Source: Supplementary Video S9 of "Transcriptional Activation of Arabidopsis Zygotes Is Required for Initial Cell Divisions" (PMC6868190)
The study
The authors stain Arabidopsis thaliana ovules and seeds for marks of active transcription, and film zygotes and early embryos inside cultured seeds with or without transcription inhibitors.

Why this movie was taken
It is one of the inhibitor treatments. A seed taken from a self-pollinated silique is cultured in N5T medium (Nitsch medium with 5% trehalose) with 0.5% DMSO and 100 µg/mL α-amanitin, which binds RNA polymerase II and blocks transcription. The seed carries two reporters driven by the WOX2 promoter, described as embryo-specific: H2B-GFP (green, nuclei) and tdTomato-RCI2b (red, plasma membrane). The green signal can be seen in elongated zygotes before they divide. Spinning disc confocal; each frame is a maximum projection of 10 planes 1 µm apart, with contrast and brightness adjusted for each channel. Single panel; printed clock in hours:minutes of incubation, 01:00 to 25:00, 25 frames, so about 1 h apart. Scale bar 50 µm.

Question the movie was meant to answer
What do the zygote and its nucleus do over about a day in this medium; does the cell divide, and if so when and how often?

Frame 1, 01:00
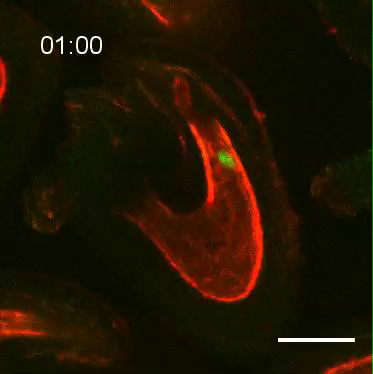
The fertilised embryo sac of an Arabidopsis seed holds two products: a zygote anchored at the micropylar end and an endosperm that fills the rest of the curved sac. In normal development the zygote elongates, moves its nucleus toward its apical end, then divides asymmetrically into a small apical cell, which founds most of the embryo, and a long basal cell, which forms mainly the suspensor. The endosperm meanwhile multiplies its nuclei without making walls.

α-Amanitin tests whether the zygote needs new RNA polymerase II transcripts for that division or can manage on stored mRNA and protein. The drug must first penetrate the seed, and existing H2B-GFP may persist, so a lit nucleus does not by itself prove ongoing transcription.

At 1 h the zygote appears undivided: H2B-GFP marks a single oval nucleus, roughly 12 by 7 µm, in the narrow micropylar arm, with no second nucleus or clear cross-wall. It sits about 50 µm from a faint, finger-like tdTomato-RCI2b structure at the micropyle, which is probably the anchored base of the zygote, so the nucleus lies well toward the endosperm, as expected in an elongated, polarised cell. It is nearer the convex wall of the arm than the concave one. The zygote's sides and tip are hard to trace, because tdTomato-RCI2b also outlines the whole sac and some of that signal probably belongs to the endosperm membrane. No endosperm nuclei show H2B-GFP, which fits the reporter's embryo specificity.

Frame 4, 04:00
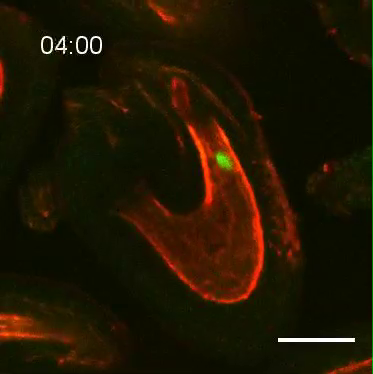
The zygote stays in interphase through the first four hours: it keeps one rounded H2B-GFP nucleus at the same place in the micropylar arm, with no condensed chromosomes, paired daughter nuclei or new cross-wall at any hourly time point. The steady position suggests the nucleus is being held at its site rather than still migrating, as expected in a polarised zygote waiting to divide.

H2B-GFP looks somewhat brighter and more evenly filled by 4 h. The cell could be translating and maturing reporter from mRNA made before the block, or still transcribing while α-amanitin penetrates; a small focus shift could also contribute, so this does not show whether the drug is acting yet.

The embryo sac keeps its size and smooth outline, so it shows no sign of collapse. The outer seed coat on the convex side gains patchy signal, probably autofluorescence or a stress response in maternal cells rather than WOX2 reporter activity.

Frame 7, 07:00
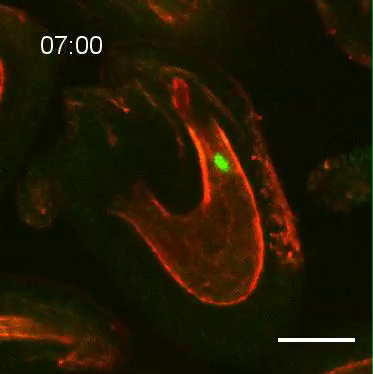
The zygote is still undivided at 7 h and goes on gaining reporter. Its single H2B-GFP nucleus is brighter and sharper-edged, with its long axis turned closer to that of the micropylar arm. Its outline is no smaller than at 4 h, so there is no sign that the chromatin is packing into less space; the cell more likely holds more H2B-GFP. The nucleus stays within about 1 µm of its earlier distance from the micropylar base, so its apical position is kept, although it has moved a little from the convex wall toward the middle of the arm.

New histone reporter could come from translation of mRNA made before the block, from maturing GFP, or from transcription that the drug has not yet stopped; a small focus change could add to it. A cell entering mitosis should look different: in a companion α-amanitin seed whose zygote does divide, the H2B-GFP area falls to about a third just before two nuclei appear. In the companion seed given DMSO alone, the zygote has already divided by 6 h, so this one is late by comparison.

The tdTomato-RCI2b finger at the micropyle, probably the zygote's base, also brightens while the sac outline dims. The endosperm-filled sac keeps its smooth, distended outline, which argues against general collapse. Signal in the maternal seed coat spreads and becomes more granular along the convex flank, probably reflecting local stress or autofluorescence.

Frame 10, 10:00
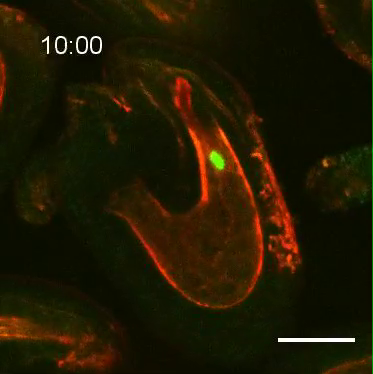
The zygote remains undivided at 10 h, and its nucleus has started to leave its apical position. From about 8 h the single H2B-GFP nucleus backs away from the endosperm, ending about 3 µm nearer the micropylar base. It also continues to cross the arm and now sits midway between the convex and concave walls. The concave wall shifts toward the micropyle over the same hours, so the retreat is only about 1 µm when judged against that wall.

The nucleus grows slightly and keeps a smooth oval form, its long axis along the arm, at every hourly time point since 7 h. Enlargement without condensed chromosomes, a plate or two nuclei argues against mitosis, and equally against collapse of the chromatin. An interphase nucleus still taking up histone reporter fits better, though the brightest part of the signal is now clipped by the display, so further gain is hard to judge.

A faint tdTomato-RCI2b edge about 10 µm beyond the nucleus's centre, facing the endosperm, may be the zygote's apical membrane. The finger at the micropyle keeps brightening and now joins the nuclear region by a narrow neck, so the zygote probably runs from there to that edge. The endosperm-filled sac stays distended, so the absence of division is not accompanied by general collapse.

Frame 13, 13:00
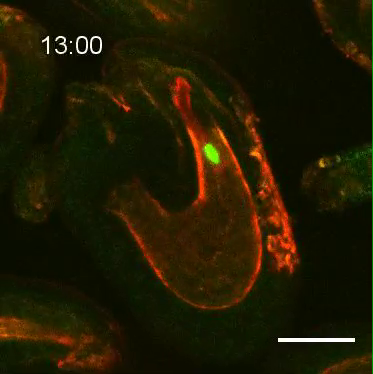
The zygote is still undivided at 13 h, and its nucleus is now clearly slipping away from the endosperm, back toward the micropylar base. The single H2B-GFP nucleus comes about 5 µm closer to the base in three hours, or about 3 µm relative to the concave sac wall, which itself shifts toward the micropyle. It lengthens by about 1 µm along the arm and stays a smooth oval, without separated chromosomes or a second nucleus.

This direction is opposite to the apical migration expected before division. The faint edge facing the endosperm recedes too, though less than the nucleus, so the zygote's tip may be shrinking back or being pushed by the sac contents. Alternatively, the nucleus may be losing its anchorage; in Arabidopsis zygotes, the vacuole forms tubules around the nucleus as it migrates apically, its shape depends on actin, and its distribution matters for polarity (PMC10739889). α-Amanitin could weaken either indirectly, by depleting short-lived transcripts, but this movie alone cannot show that. The sac remains distended.

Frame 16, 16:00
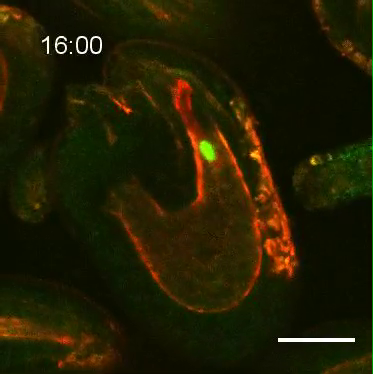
At 16 h the zygote is still undivided, and its nucleus keeps drifting toward the micropylar base and toward the concave side of the sac, continuing its slow crossing of the arm. The single H2B-GFP nucleus comes another 4-5 µm nearer the base, or about 2 µm relative to the concave wall, and leaves only a narrow gap to that wall. Most of this happens by 15 h, with about 1 µm more in the last hour. It remains a smooth, bright oval, without daughter nuclei or a new cross-wall.

A faint tdTomato-RCI2b patch on the nucleus's endosperm-facing side recedes with it by a few micrometres. If this is the zygote's apical membrane, a tip that is shrinking or being pressed back fits better than a nucleus slipping inside an unchanged cell, but the outline is too weak to be sure. The off-centre position could reflect an enlarging vacuole or weakened cytoskeletal support, neither of which is labelled.

The finger at the micropyle, probably the zygote's base, is now well over half as bright again as at 1 h, while the sac outline has faded. The arrested cell therefore probably still adds or keeps membrane reporter, from stored mRNA or incomplete inhibition, so it is not inert. The sac remains distended, so general collapse is not moving the nucleus.

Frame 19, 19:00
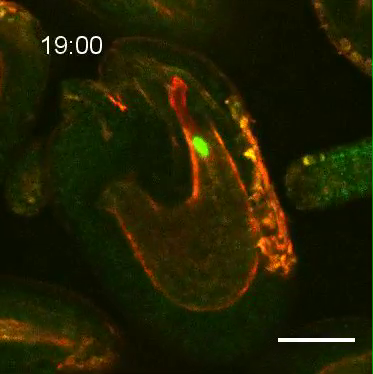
The zygote remains undivided at 19 h, and the backward drift of its nucleus has largely slowed. The whole seed shifts, but the single H2B-GFP nucleus comes only about 1 µm closer to the micropylar base, against 4-5 µm in each of the two previous three-hour spans. It now lies against the concave wall as a smooth oval, with no mitotic figure, daughter nucleus or new cross-wall at any hourly time point.

The nucleus has probably reached a new resting place, limited by the narrow arm or by cytoplasm squeezed to one side. The faint tdTomato-RCI2b patch still sits just ahead of it toward the endosperm, consistent with a short, receded apical tip rather than a freely wandering nucleus. The sharp, unbroken nuclear outline argues against chromatin breakdown, so the cell looks arrested rather than visibly dying; brightness cannot add to this, because the signal is clipped by the display.

The sac keeps its shape while its outline goes on fading. Uniform bleaching is not enough to explain this, since the zygote's probable base at the micropyle stays bright; the sac also fades in the companion seed given DMSO alone, so the fading is not a sign of α-amanitin damage.

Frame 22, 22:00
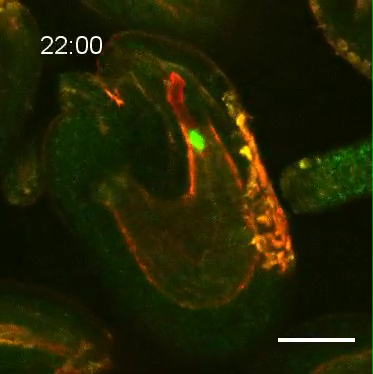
The zygote remains undivided at 22 h. Its single H2B-GFP nucleus is still a smooth, bright oval against the concave wall, with no mitotic figure, second nucleus or new cross-wall at any hourly time point. It has crept another 1-2 µm toward the micropylar base, so any remaining drift is slow and close to measurement error. The cell has neither resumed apical migration nor attempted a late division, which favours a stable block over a brief delay. In the companion seed given DMSO alone the zygote divided by 6 h, so the medium and solvent do not by themselves prevent division. In another seed at this α-amanitin dose, however, the zygote divided between 10 and 11 h, so the block is not uniform. Loss of short-lived transcripts needed for mitotic entry is a probable cause, but poor health of this one seed cannot be excluded.

The endosperm-filled sac keeps its overall shape, while its tdTomato-RCI2b outline weakens further around the broad central part. Because signal persists at the micropylar end, uniform bleaching is not the whole explanation; reporter turnover or tilt out of the imaged planes remain possible, and the same fading occurs in the DMSO seed.

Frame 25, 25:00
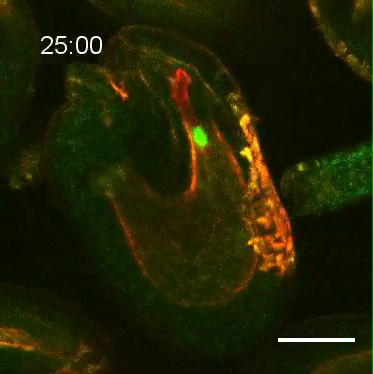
The zygote ends the 25 h recording without dividing: it still has one smooth H2B-GFP nucleus, with no mitotic figure, daughter nucleus or new cross-wall. The nucleus shifts by 2-3 µm, but the micropylar structures shift with it, so the whole seed is moving and the possible basal creep I noted at 22 h has not continued. The nucleus remains against the concave wall, about 15 µm nearer the micropylar base than at the start. The faint tdTomato-RCI2b patch lies just ahead of it, so the cell has neither resumed growing toward the endosperm nor attempted a late division.

The intact nucleus and still-distended sac suggest a zygote arrested before mitosis, not one visibly breaking down. Probably, new RNA polymerase II transcripts help it enter division and hold its nucleus apically, and stored products did not sustain either here. Since another zygote at this dose did divide, though later than the DMSO one, the amount of drug reaching the cell or the stage at which it arrives may decide between delay and arrest. One seed cannot exclude injury or drug toxicity, and persistent H2B-GFP proves neither viability nor transcription; more seeds and drug washout would help separate these.

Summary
An Arabidopsis zygote normally carries its nucleus toward the endosperm-facing tip, then divides unequally into a small apical and a long basal cell. α-Amanitin tests whether this needs new RNA polymerase II transcripts. Here the zygote begins with one H2B-GFP nucleus in the micropylar arm (01:00), about 50 µm from its probable base at the micropyle, and holds it at that distance until about 08:00. H2B-GFP brightens over these hours and the nucleus then enlarges; it never condenses. From about 08:00 to 16:00 the nucleus retreats some 12 µm toward the base, then only about 3 µm more by 25:00. Over most of the recording it also crosses from the convex to the concave side of the arm, and a faint edge that may be the zygote's tip recedes with it. Probably the cell lacks short-lived products needed for mitotic entry and for apical positioning of the nucleus. The zygote's probable base gains tdTomato-RCI2b while the distended sac's outline weakens, and granular signal builds up in the convex seed coat. The zygote looks arrested, not visibly disintegrating.

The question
The zygote does not divide in 25 h in this medium: zero divisions. It keeps one H2B-GFP nucleus at every hourly time point, with no mitotic figure, daughter nucleus or new cross-wall (01:00, 07:00, 13:00, 19:00 and 25:00 show this). The nucleus brightens by 07:00, recedes mainly between 08:00 and 16:00, then rests against the concave wall. The movie answers the division question clearly for this seed, and nuclear behaviour fairly well. It answers only partly what the cell itself does, because its outline is faint. In the companion DMSO seed the zygote divided by 06:00 and divided further by 12:00, so culture and solvent alone do not block division. In another seed at the same α-amanitin dose it divided between 10:00 and 11:00, so arrest is one outcome and delay another. Single seeds cannot prove that blocked transcription is the cause, nor that the block is reversible.

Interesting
1. The nucleus retreats basally by about 15 µm, and sideways, instead of holding its apical place. Apical positioning may need continuing gene expression, or the zygote's tip may be shrinking. I am confident of the movement, but not of the cause. Actin, microtubule and vacuole markers, in drug and DMSO alone, would test this.

2. H2B-GFP rises without any condensation and persists to 25:00, and the zygote's probable base gains tdTomato-RCI2b as well. This could be translation of stored mRNA, GFP maturation or incomplete inhibition. I am fairly sure of the early rise, but focus may contribute, and clipping hides any later change. Unsaturated full z-stacks, photobleaching recovery with and without cycloheximide, and staining for phosphorylated RNA polymerase II would separate these.

3. The maternal seed coat gains granular signal in both channels along one flank, while tdTomato-RCI2b fades around the sac. The first is probably autofluorescence from stress or phenolics. The second also happens in the DMSO seed, so it is more likely reporter turnover or bleaching than a drug effect. I am sure of both changes and less sure of their meaning. Reporter-free seeds, spectral imaging and viability dyes would help.

